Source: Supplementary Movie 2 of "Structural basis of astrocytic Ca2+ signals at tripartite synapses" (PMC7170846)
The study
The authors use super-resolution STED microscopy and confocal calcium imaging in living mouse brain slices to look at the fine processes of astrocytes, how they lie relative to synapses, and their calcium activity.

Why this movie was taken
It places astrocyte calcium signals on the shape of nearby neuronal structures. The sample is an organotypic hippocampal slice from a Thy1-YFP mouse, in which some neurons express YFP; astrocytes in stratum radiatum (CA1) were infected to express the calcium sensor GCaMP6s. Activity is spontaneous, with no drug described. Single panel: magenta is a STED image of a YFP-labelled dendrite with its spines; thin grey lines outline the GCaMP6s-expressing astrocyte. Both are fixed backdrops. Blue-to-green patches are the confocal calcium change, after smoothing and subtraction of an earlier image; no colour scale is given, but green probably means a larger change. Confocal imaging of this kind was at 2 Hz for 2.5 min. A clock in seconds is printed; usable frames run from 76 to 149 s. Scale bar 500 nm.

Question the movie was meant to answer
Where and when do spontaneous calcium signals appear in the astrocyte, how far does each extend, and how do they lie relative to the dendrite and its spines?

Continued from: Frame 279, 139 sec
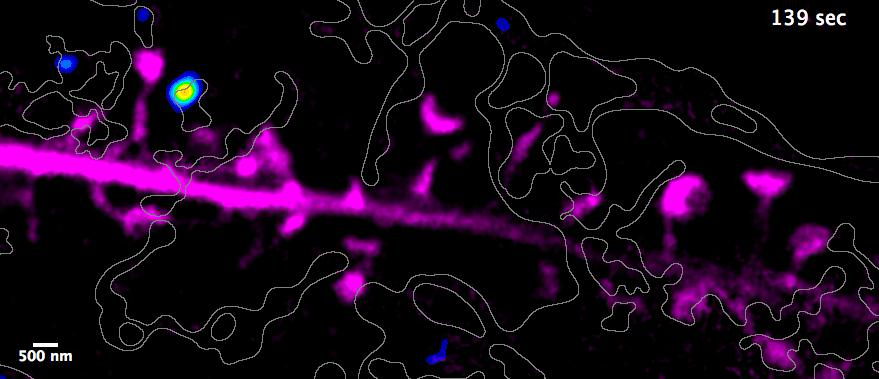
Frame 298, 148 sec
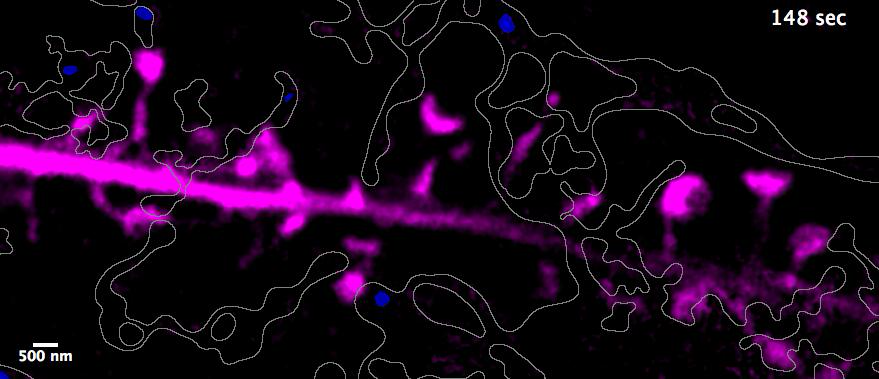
The astrocyte clears its third calcium rise beside the long-necked spine, again without igniting the neighbouring processes through any visible path. The peak holds a fairly high level until 140 s, lower than in its first two episodes, drops to a low level by 142 s, is a trace by 144 s and is undetectable by 147 s. This episode is shorter than the plateau of 122-128 s, in a footprint that only shrinks in place. Release or entry probably stopped sooner this time, so clearance and dilution were not masked by continued influx.

As that compartment falls, the process capping the same spine's head brightens at 142 s and fades by 144 s. Its earlier rise came just before the compartment fired, so the order is not fixed, and neither site clearly drives the other; shared synaptic input or coincidence remain possible.

The compact site among the looping processes persists, reaches a middle level at 143 s and brightens weakly again at 146-147 s, which supports a real source that keeps recurring. A weak spot in the arching process at the opposite field edge also returns repeatedly from 138 s. The old node below the dendrite shows only faint traces, leaving the astrocyte nearly quiet as recording ends.

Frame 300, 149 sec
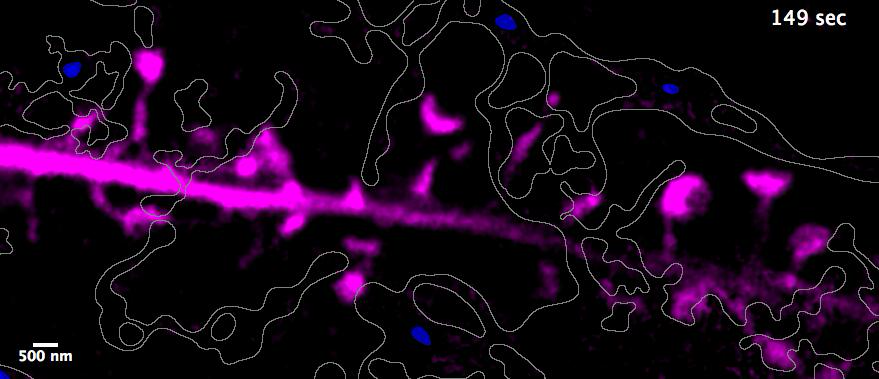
The astrocyte ends the recording at low activity, with only weak, scattered calcium signals and no new large event. Over the last second, the process capping the long-necked spine's head brightens by one displayed level and then drops out. The compartment beside that spine stays silent, so the cap can be active without its neighbour. That weakens the case for tight coupling or a shared input that always recruits both, although this brief rise is within flicker.

Below the dendrite, the node's trace shrinks and vanishes, a speck comes and goes near the old far site, and a faint patch then appears about 1 µm from the node, near the intermediate site. No bridge joins them, so this is too weak to show calcium moving between them. It may be low residual release or entry at the same hot spots, or noise. The spot among the looping processes persists, further supporting a weak local source. The faint new patch in the thicker process could be either.

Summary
The astrocyte runs calcium as many small, semi-independent compartments in the fine processes threading past a YFP-labelled dendrite. Each rise probably starts with local release or entry and ends through dilution, buffering and pumping. At 76-78 s a thicker process and a junction beside the dendrite were active, with a weak rise in a branching process at the field edge. Activity then built up below the dendrite, where a node beside a spine head, a spot next to it and a site nearly 2 µm away joined in an event about 2.6 µm long at 92 s and then simmered for over ten seconds, exchanging the lead without a reliable order. From 101 s a field-edge site pulsed for almost 20 s. From 104 s a compact site among looping processes rose and then kept recurring to the end. A thinner process flickered from 107 s, with a pause at 118 s, until about 128 s. A compartment beside a long-necked spine fired at 119 s, stayed high from 122 to 126 s, and fired more weakly at 139 s. The branching process fired strongly at 129 s, one arm slightly before the other. By 147-149 s only weak traces remained. No wave crossed the visible territory.

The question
The movie answers where, when and how far fairly clearly, and the relation to spines only partly. Spontaneous rises recurred at preferred sites, lasted from about a second to many seconds, and mostly spanned 0.5-1.4 µm (76, 109, 121 s); some reached 2.6-3 µm along one process (92, 115 s). Several strong rises lay beside spine heads (92, 119, 139 s), but others did not (the thicker process at 76-78 s), and many spines had no neighbouring signal. Confocal blur, a single plane and a fixed backdrop make contact and extent approximate, and half-second shifts of a weak peak within one process are close to noise. Unlabelled boutons and unreported synaptic activity leave any synaptic trigger untested.

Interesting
First, in the branching process one arm lit half a second before a second branch, about 1 µm away, reached the top level (129 s). Calcium or IP3 may have travelled along the process and recruited further release. Confidence is moderate in the order, low in the mechanism, because one interval separates them. Image faster in three dimensions and uncage IP3 in one arm, with and without IP3R2.

Second, the spine-side compartment held a plateau for several seconds after 122 s, but its first and third rises fell sooner. Duration may depend on continuing release or entry, not sensor kinetics alone. Confidence is moderate. Compare decays after blocking stores, membrane entry or pumps, using faster imaging.

Third, two astrocyte profiles flanking the long-necked spine brightened at different times and in changing order (137-149 s). One synapse may have separately controlled astrocytic neighbours. Confidence is low, because the weaker signals approach flicker. Image glutamate alongside astrocyte calcium while stimulating that spine's input, and trace the profiles in three dimensions.

